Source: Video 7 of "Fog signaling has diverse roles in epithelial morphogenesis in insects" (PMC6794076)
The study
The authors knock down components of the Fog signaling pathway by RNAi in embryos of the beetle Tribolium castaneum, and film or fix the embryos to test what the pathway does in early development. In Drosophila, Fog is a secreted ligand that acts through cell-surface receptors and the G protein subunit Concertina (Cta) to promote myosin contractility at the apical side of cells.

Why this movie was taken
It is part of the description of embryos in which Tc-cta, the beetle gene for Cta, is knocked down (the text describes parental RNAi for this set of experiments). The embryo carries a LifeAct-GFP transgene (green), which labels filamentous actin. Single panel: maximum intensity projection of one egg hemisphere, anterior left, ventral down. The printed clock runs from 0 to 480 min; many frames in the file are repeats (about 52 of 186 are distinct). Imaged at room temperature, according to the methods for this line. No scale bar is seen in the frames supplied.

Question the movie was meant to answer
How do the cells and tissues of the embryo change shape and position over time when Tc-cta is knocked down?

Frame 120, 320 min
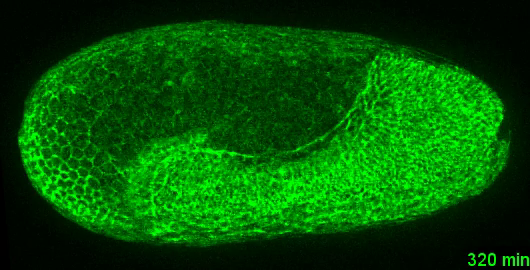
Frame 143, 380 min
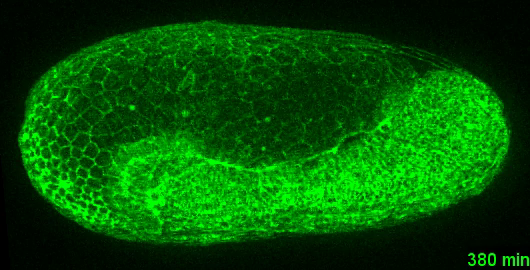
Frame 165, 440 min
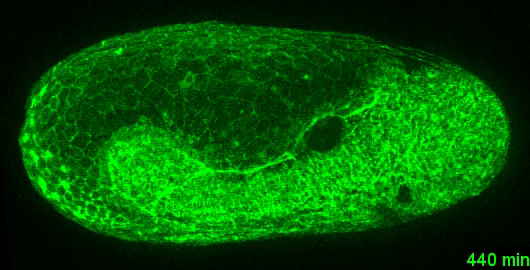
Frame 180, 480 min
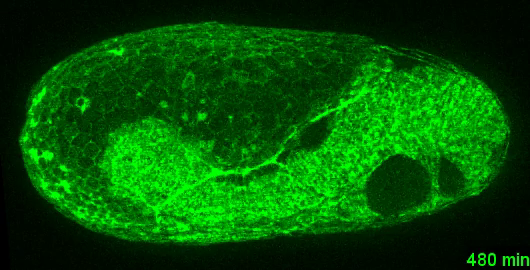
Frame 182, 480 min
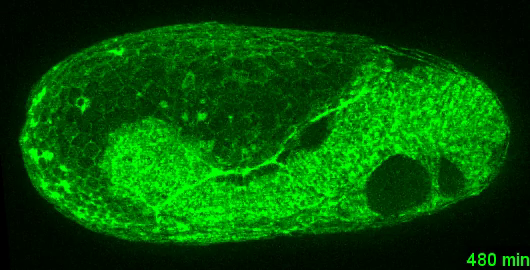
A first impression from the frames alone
Smooth-edged holes open late in posterior rudiment tissue that never visibly folded in. Seen: one small dark opening lies beside a dim, thinned patch at 440 min. It is much larger and rounded by 460-480 min, and a second opening appears behind it across a narrow F-actin-rich bridge. Neither margin carries a strong F-actin purse string. Known: the same study reports gaps in the blastoderm after Fog-pathway knockdown, and epithelial wounds often assemble actin rings. Inference: tissue that should have been internalized stays at the surface, is stretched, and fails where cohesion or basal closure is weak. Loss of Cta might also weaken the contractile repair response, which would be a second role. Phototoxicity or yolk pressure could also open the tissue.

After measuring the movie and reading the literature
Late belly-side tears in Tc-cta knockdown beetle embryo
In one filmed beetle embryo with the signalling gene Tc-cta knocked down, round holes open late in the rear underside; they are real, and the authors already show and label them in this same embryo.

What cannot be tested comes first: no sections, membrane marker, recoil or control wounds exist in these files, so the cause of the holes is inferred. What is seen is one Tc-cta knockdown embryo, two posterior-ventral holes and three time points.

In this embryo the posterior fold does not form and the germ rudiment stays spread over the egg surface. Late in the film its rear underside opens. The file has 25 distinct time points, so frames 165-182 mean 440, 460 and 480 min. The main hole grows from about 160 to about 1,000 to about 2,800 pixels, near 3% of the projected egg; a second of about 670 pixels opens behind it. Brightness was steady until 400 min, then collapsed locally. The floor equals that of the earlier boundary hole and lies below serosa, which fits exposed yolk without proving it.

The ventral margin has no F-actin ring, although the same measure detects the serosal cable at the lateral hole. But the germ-rudiment side of that lateral hole also lacks a ring, so this says little about repair. The lateral hole shrinks as the ventral one grows, a hint of shared tension from one embryo.

None of the four other movies opened shows a clear ventral hole. The other Tc-cta film stops at 400 min, but a Tc-fog+Tc-T48 embryo filmed to 620 min shows only a lateral gap, which counts against a fully penetrant ventral defect. Boundary gaps appear in three of four distinct other knockdown embryos; by eye, no comparable tear in three wild types. An automatic detector gave wild-type false hits and missed the largest hole, so it adds only limited support.

The source reports the finding. Figure 2-figure supplement 3 labels "ventral rupture" and "lateral rupture" in this same embryo, and the text describes holes at posterior-ventral regions. For Tc-fog, ventral holes occur in 29% of 49 scorable affected embryos, against 96% of 111 for serosal rupture. No Tc-cta frequency was found.

The best explanation is tearing secondary to failed morphogenesis: an uncovered germband with late mesoderm internalization breaks at weak sites. Against it being that simple, 95% lack the fold but only 29% have the ventral hole. Filming damage is not excluded for this egg, because the scoring legend does not separate live from fixed embryos. The reader's "should have been internalized" is only partly right: mesoderm does go in after Tc-fog knockdown. A repair role, floated by the authors for the blastoderm, is untested here.

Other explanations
(1) Primary weakness of cohesion or repair from loss of Cta: about 0.15. For: blastoderm gaps after Fog-pathway embryonic RNAi, and the authors' suggestion, for the blastoderm, that Fog prevents or heals fractures; no ring at the ventral margin. Against: no ring on the germ-rudiment side of the lateral hole either, the serosal cable still forms, and no control wound exists.
(2) Phototoxicity or mounting damage in one filmed egg: about 0.12. Against: ventral holes scored in 29% of 49 Tc-fog embryos, and 98% of 124 water controls normal. The study used live and fixed embryos, but the scoring legend does not say which were scored, so this is not excluded for this egg.
(3) Intact but thin or actin-poor layer, or local focus/projection effect: about 0.06. Against: sharp edge, floor below serosa and equal to the lateral rupture. No section was available.
(4) Normal serosal-window-like opening: about 0.02. It expands rather than closes, and is in the wrong place.

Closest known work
PMC6794076 (opened; source): same embryo, same holes, same wording, plus a Tc-fog frequency. Left as new: only area over time, rim actin measurement and the lateral hole shrinking, all n=1. PMC7645651 (passages opened; nearest other paper): laser cuts show tension in the expanding wild-type Tribolium serosa; differs in tissue and has no knockdown tear. PMC6047830 (keyword passages opened): wild-type amnion/dorsal ectoderm; no tears in passages found. PMC12527943 (keyword passages opened): fly gastrulation mechanics; nothing relevant under rupture, tear or hole. PMC4786423 (abstract only): normal late rupture of amnion and serosa; different stage and tissue.

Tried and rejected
Frames 165-182 as many observations: only three time points. Bleaching or focus loss: serosa and deeper tissue steady. Missing ring as repair failure: not specific. Whole-image thresholds merged holes with the egg edge, so local regions were used. Automatic detector: first version returned nothing; the second found the known holes but missed the largest and gave false hits in wild type, so wild-type absence rests on viewing. Video 1 gap as a ventral repeat: it spreads from the boundary. Holes at the start of Video 14: earlier blastoderm gaps, a different defect. Dark spot in Figure 2-figure supplement 1B as a second Tc-cta case: too ambiguous.

